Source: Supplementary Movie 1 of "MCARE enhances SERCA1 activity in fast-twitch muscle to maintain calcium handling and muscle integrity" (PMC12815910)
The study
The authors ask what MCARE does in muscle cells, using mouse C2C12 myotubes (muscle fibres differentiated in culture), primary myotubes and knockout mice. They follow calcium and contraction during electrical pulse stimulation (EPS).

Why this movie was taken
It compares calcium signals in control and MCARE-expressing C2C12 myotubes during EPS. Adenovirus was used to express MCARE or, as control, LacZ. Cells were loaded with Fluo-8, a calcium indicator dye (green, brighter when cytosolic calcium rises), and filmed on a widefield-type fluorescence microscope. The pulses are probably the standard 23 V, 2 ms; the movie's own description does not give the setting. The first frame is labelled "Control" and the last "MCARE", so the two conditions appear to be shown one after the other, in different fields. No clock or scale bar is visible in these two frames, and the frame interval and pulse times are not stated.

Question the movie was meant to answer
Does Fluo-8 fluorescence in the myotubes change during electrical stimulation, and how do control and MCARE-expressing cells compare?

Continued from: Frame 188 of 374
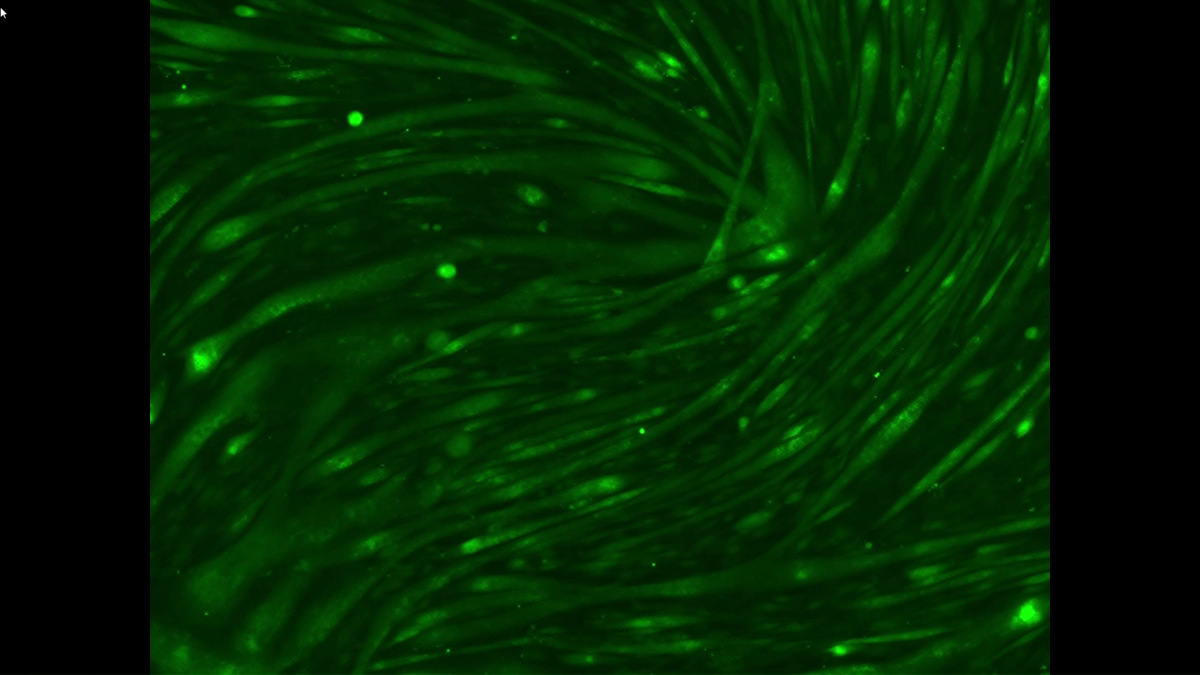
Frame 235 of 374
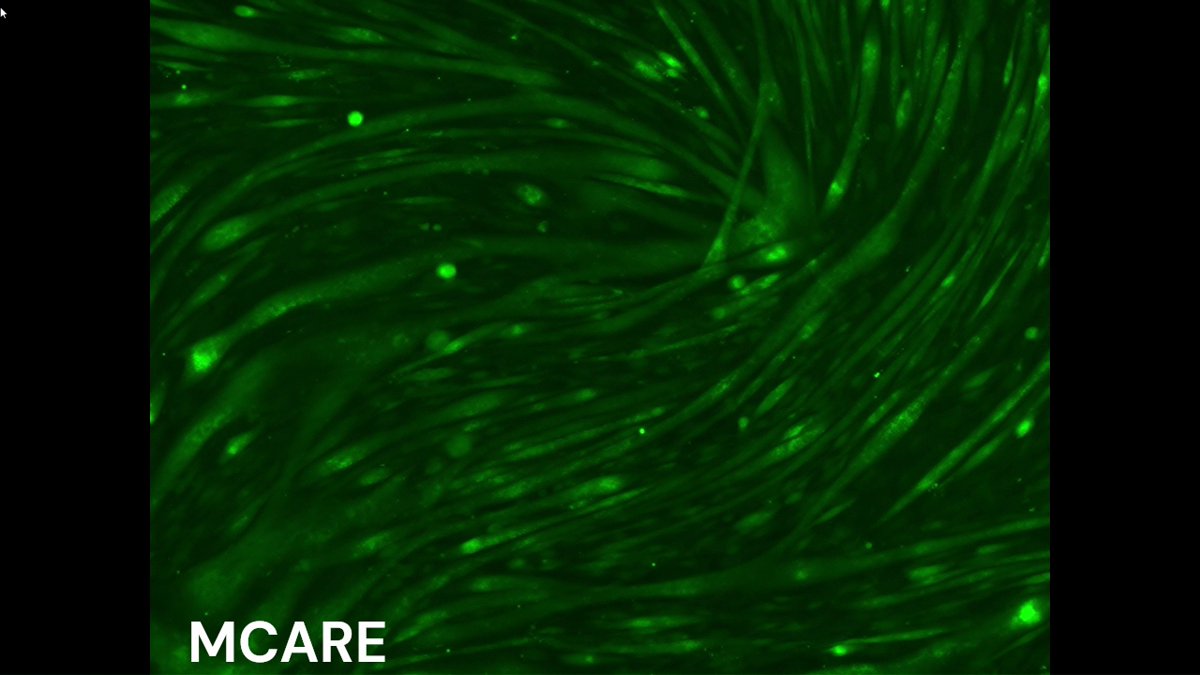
The MCARE-expressing myotubes, now labelled as such, hold a quiet baseline. Fluo-8 in the long shafts, the broad tubes and the bright swollen tube end stays within the flicker between frames, and no tube shortens or pulls on its neighbours. MCARE expression therefore does not set off obvious spontaneous calcium waves, oscillations or twitching here, so RyR1 is probably mostly closed, with SERCA and surface export matching the resting leak.

This does not show that resting calcium is normal. A steady shift in leak or uptake could leave the baseline higher or lower without making it fluctuate, and Fluo-8 brightness cannot be compared directly between fields. Nor does it show weak excitation, because the control tubes were quiet for about twice as many frames before their synchronous release. If both cultures followed the same schedule, this is still the pre-stimulus period, and it gives each tube a stable reference for any later response.

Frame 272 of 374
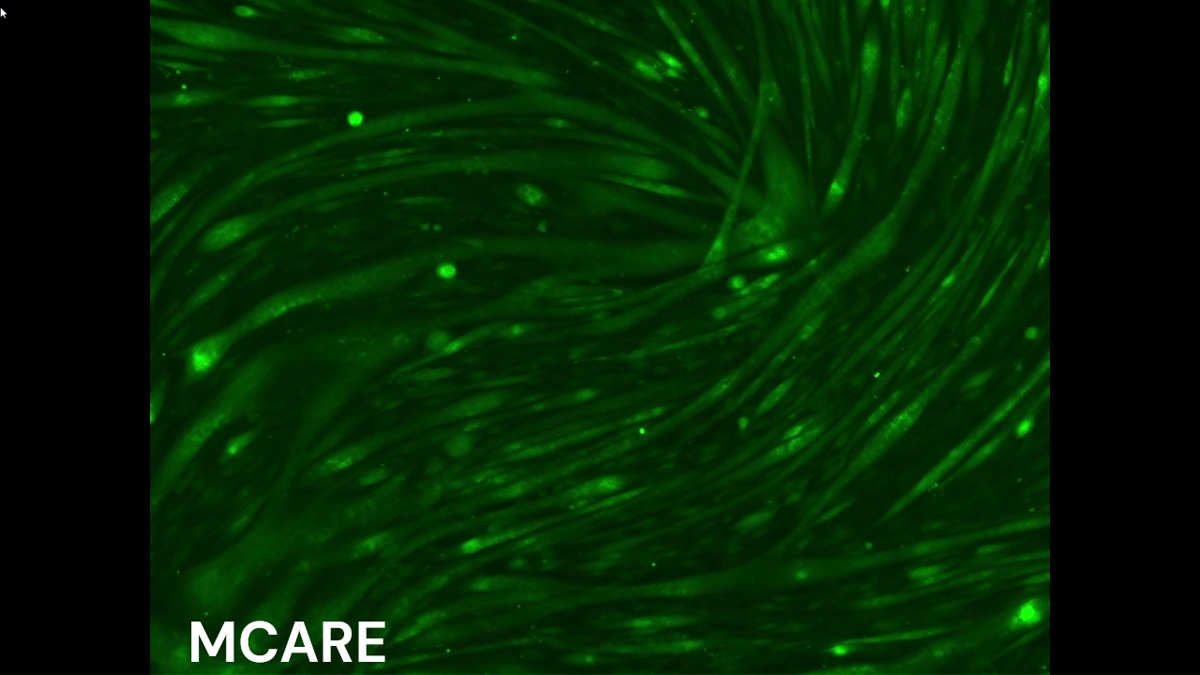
The MCARE-expressing myotubes did not visibly change: Fluo-8 along the broad tubes, the slender aligned bundles and the swollen tube ends stays within the flicker between frames, and no tube shortens or tugs on its neighbours. Release and removal of calcium therefore still appear balanced. The steady signal also gives no sign of a slow calcium build-up, such as a growing RyR1 leak or failing SERCA uptake might cause, or of marked dye fading.

This silence is not evidence that MCARE blocks the response. The cells have been followed for about 84 frames since the cut, fewer than the 94 quiet frames before the control tubes fired, and the pulse need not fall at the same point in each recording. A synchronous rise after a pulse would show that release is preserved; its absence would point to impaired excitation, coupling or release, provided the pulse was delivered.

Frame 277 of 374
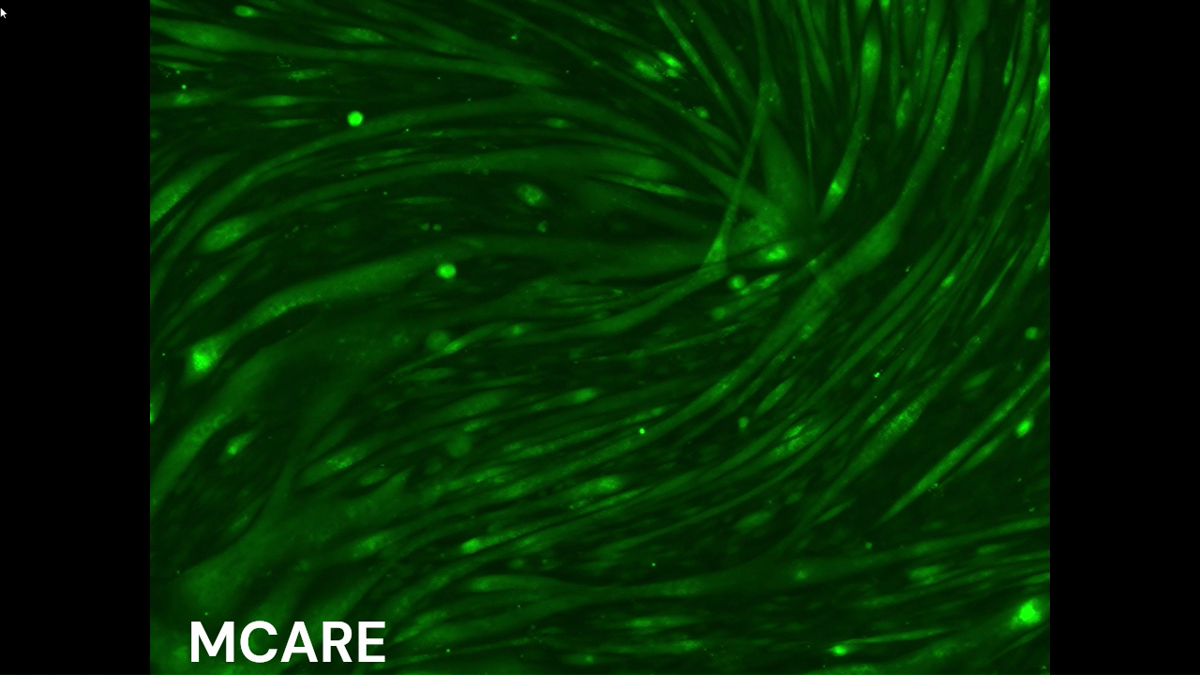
The MCARE-expressing myotubes now release calcium, so MCARE does not abolish the response. Fluo-8 rises along tubes in separate bundles, including the shaft behind the bright swollen end, the broad tubes beside it and some that were barely visible at rest. The round cells and many spindle cells hardly change, which argues against a brighter lamp.

The near-simultaneous rise, with no wave between tubes, fits an external pulse acting through Cav1.1 and RyR1. It comes in two shared steps, about 60% at frame 273 and the rest at frame 277, with the image held in between. That could be one release first caught before its peak, so it does not show slower release than in control; two closely spaced pulses would look similar.

The response is smaller than in control. The most responsive tenth of this field rises about 22% above its own rest, against about 54% in the control field, and fewer areas respond. That fits less RyR1 release, a smaller store, weaker excitation or faster uptake, but maturity, dye loading and image scaling may differ between fields. No decay has begun, and the tubes do not visibly shorten.

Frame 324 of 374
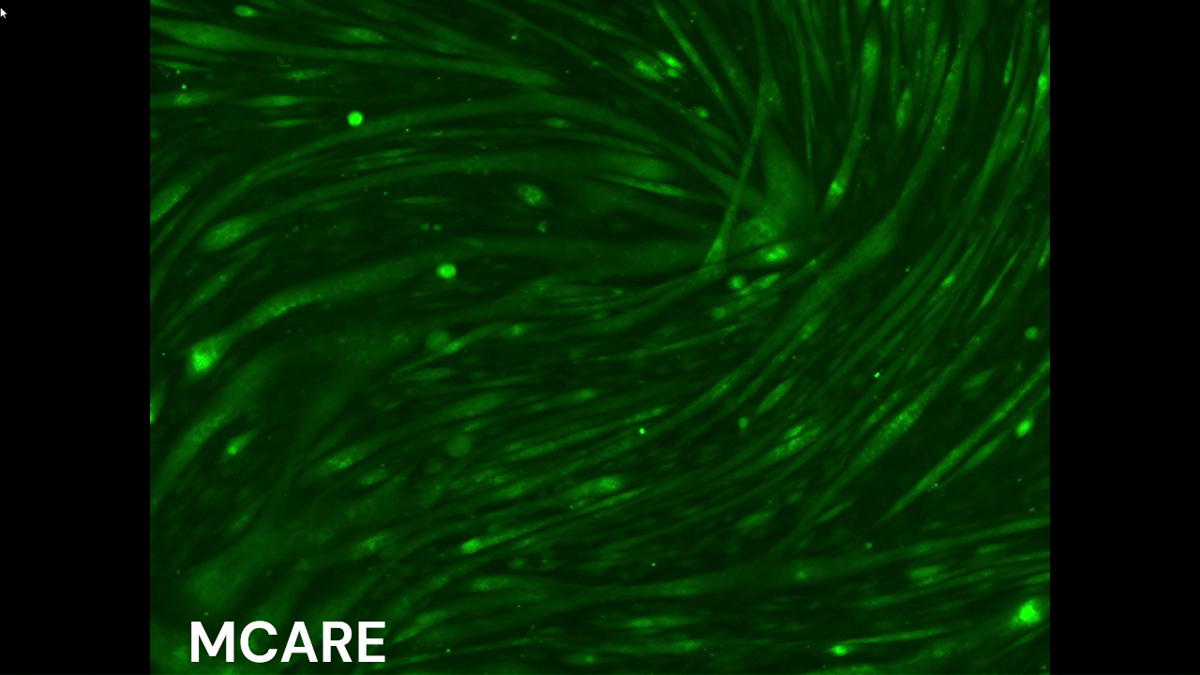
The MCARE-expressing myotubes now clear the calcium they released. Fluo-8 stays at its peak until about frame 280, then falls along the shaft behind the bright swollen end, the broad tubes below it and the slender bundles across the field. Just under a fifth of the rise is left at about frame 301 and only around a twentieth now. The round cells stay about as bright, so bleaching or a dimmer lamp is unlikely to be the main cause.

As in control, SERCA is probably doing most of the work, with calcium leaving buffers and dye stretching out the tail. Scaled to its own peak, the decline closely matches control: typical tubes lose half their rise in about 9 to 10 frames, with a time constant near 15 frames in both fields. Faster cytosolic clearance by MCARE therefore gains no support here, and a smaller release, smaller store or weaker excitation explains the smaller transient more easily. If playback speed differs between the recordings, this comparison would not hold.

No second synchronous rise is evident, which makes a continuing train of effective pulses unlikely. The tubes keep their length and position, so as in control, calcium release produces no visible contraction.

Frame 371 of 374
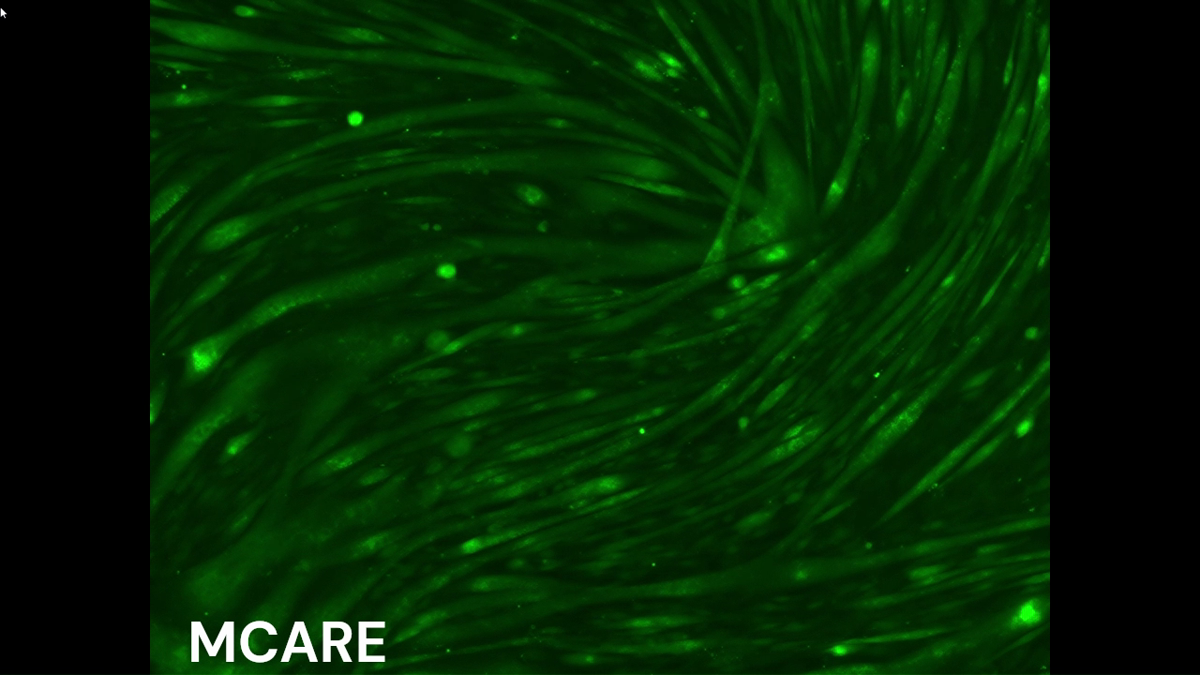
The MCARE-expressing myotubes have settled, with only the last few per cent of the calcium rise fading over this stretch. Fluo-8 in the broad tubes, the fan-shaped tube end and the slender bundles beside it reaches its level before the response, and no tube shortens or shifts. SERCA uptake and surface export probably match the leak again, as in control, though this cannot show whether the store has refilled. The round cells drift down by a similar slight amount, so the faint dip below the starting level is more likely bleaching than an undershoot of calcium.

Across the movie, both cultures stay quiet, give one near-synchronous calcium release without visible contraction, and recover over tens of frames. The MCARE tubes' rise is under half the control rise when each is compared with its own rest, while the two decay at much the same rate. That pattern fits MCARE reducing RyR1 release, the store or excitation better than speeding uptake; fewer mature tubes or uneven dye loading could mimic it. Caffeine-evoked release would help test the store and RyR1, and a membrane-potential dye the excitation.

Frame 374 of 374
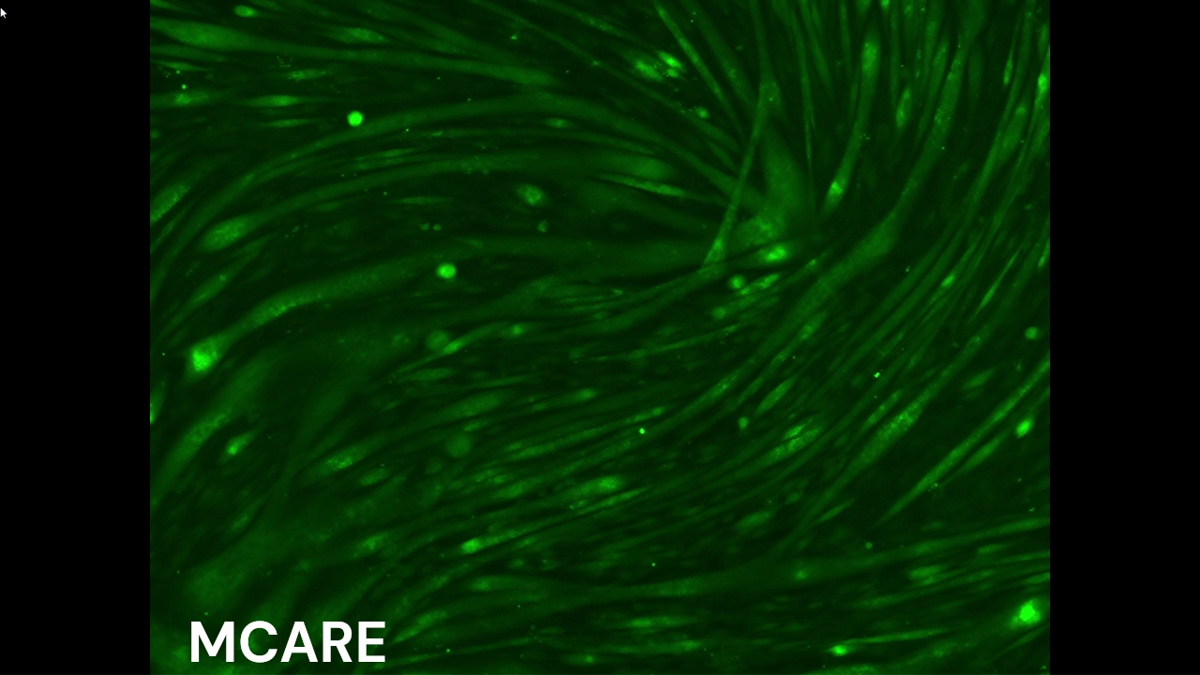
The MCARE-expressing myotubes did not visibly change over these last few frames. Fluo-8 in the fan-shaped tube end, the broad tube beside it and the slender bundles stays within the flicker between frames, and every tube keeps its length and position. The movie therefore ends with these cells at a steady calcium level, where SERCA uptake and surface export probably still match the leak.

So short a stretch adds little to the comparison, but it shows no late second release and no delayed twitch. What the movie supports is that MCARE-expressing tubes can still release calcium and clear it, and that in this field the release is smaller than in control relative to rest. It does not establish a slower release. Whether MCARE causes the difference still rests on one field per condition, so it needs each tube's change from its own baseline, measured across several cultures with known pulse times.

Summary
C2C12 myotubes are fused syncytia. In skeletal muscle generally, depolarisation acts through Cav1.1 to open RyR1, calcium leaves the sarcoplasmic reticulum, and SERCA pumps it back. Fluo-8 reports the resulting rise and fall in cytosolic calcium.

Control myotubes stayed quiet from frames 1 to 94, then released calcium almost together at frame 95. The most responsive tenth of the field peaked about 54% above its own rest by frame 98. About 70% of that rise was left at frame 101, 45% at 107, a little over 10% at 131 and almost none by 187, so the response was reversible.

At frame 188 the movie cut to another culture, the MCARE-expressing myotubes. These were quiet until frame 272, rose in two steps at frames 273 and 277 to about 22% above rest, kept just under a fifth of the rise at frame 301, and were back at baseline before the end at frame 374.

Neither culture visibly shortened. The synchrony fits an electrical pulse, but pulse times and real time are unknown.

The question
The movie answers this partly. Fluo-8 rises transiently in both cultures, and MCARE-expressing tubes respond more weakly: their rise relative to rest is under half of control, and about 17% of the field rises by more than a tenth, against about 30% in control. Scaled to its peak, the decay is much the same, with a time constant near 15 frames in both, assuming equal playback speed. Faster cytosolic clearance is therefore not supported. The pattern fits MCARE reducing RyR1 release, the available store or excitation. Other work offers precedents: overexpressing the SERCA inhibitor myoregulin lowers the store in C2C12 myotubes (PMC9536258), and TMEM233 can associate with the sodium channel Nav1.7 and subtly change its inactivation (PMC10147923). Neither shows what MCARE does here. There is one field per condition and no pulse record, and tube maturity, dye loading and image scaling may differ, so the movie cannot prove the cause or identify the mechanism.

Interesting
1. Small oval patches inside control tubes, probably nuclei, lag behind the cytosol. Their surroundings brighten more at frame 95, when the patches show about 63% as much rise, but the two match by about frame 118. Calcium probably enters nuclei late and leaves late. I am confident of the lag, less that the patches are nuclei. Test: repeat with a nuclear stain and fast confocal imaging.

2. Calcium rises without visible shortening in either culture, yet in the paper's companion contraction movie control myotubes clearly contract and MCARE myotubes move much less. General sarcomere immaturity is therefore a weaker explanation; a different stage of culture, firm attachment or a contraction blocker used for imaging could each explain it. I am fairly confident there is no large shortening here, but small movements could be missed. Test: measure calcium and movement in the same tubes under the same pulses.

3. One thin control tube beside the widest one rises later and clears about half as fast as its broad neighbour. It could have less SERCA, more buffer or longer release. I am confident of the slow decay, less of the cause, since it is one tube. Test: map decay time for every tube, then stain the same tubes for SERCA, RyR1 and parvalbumin.

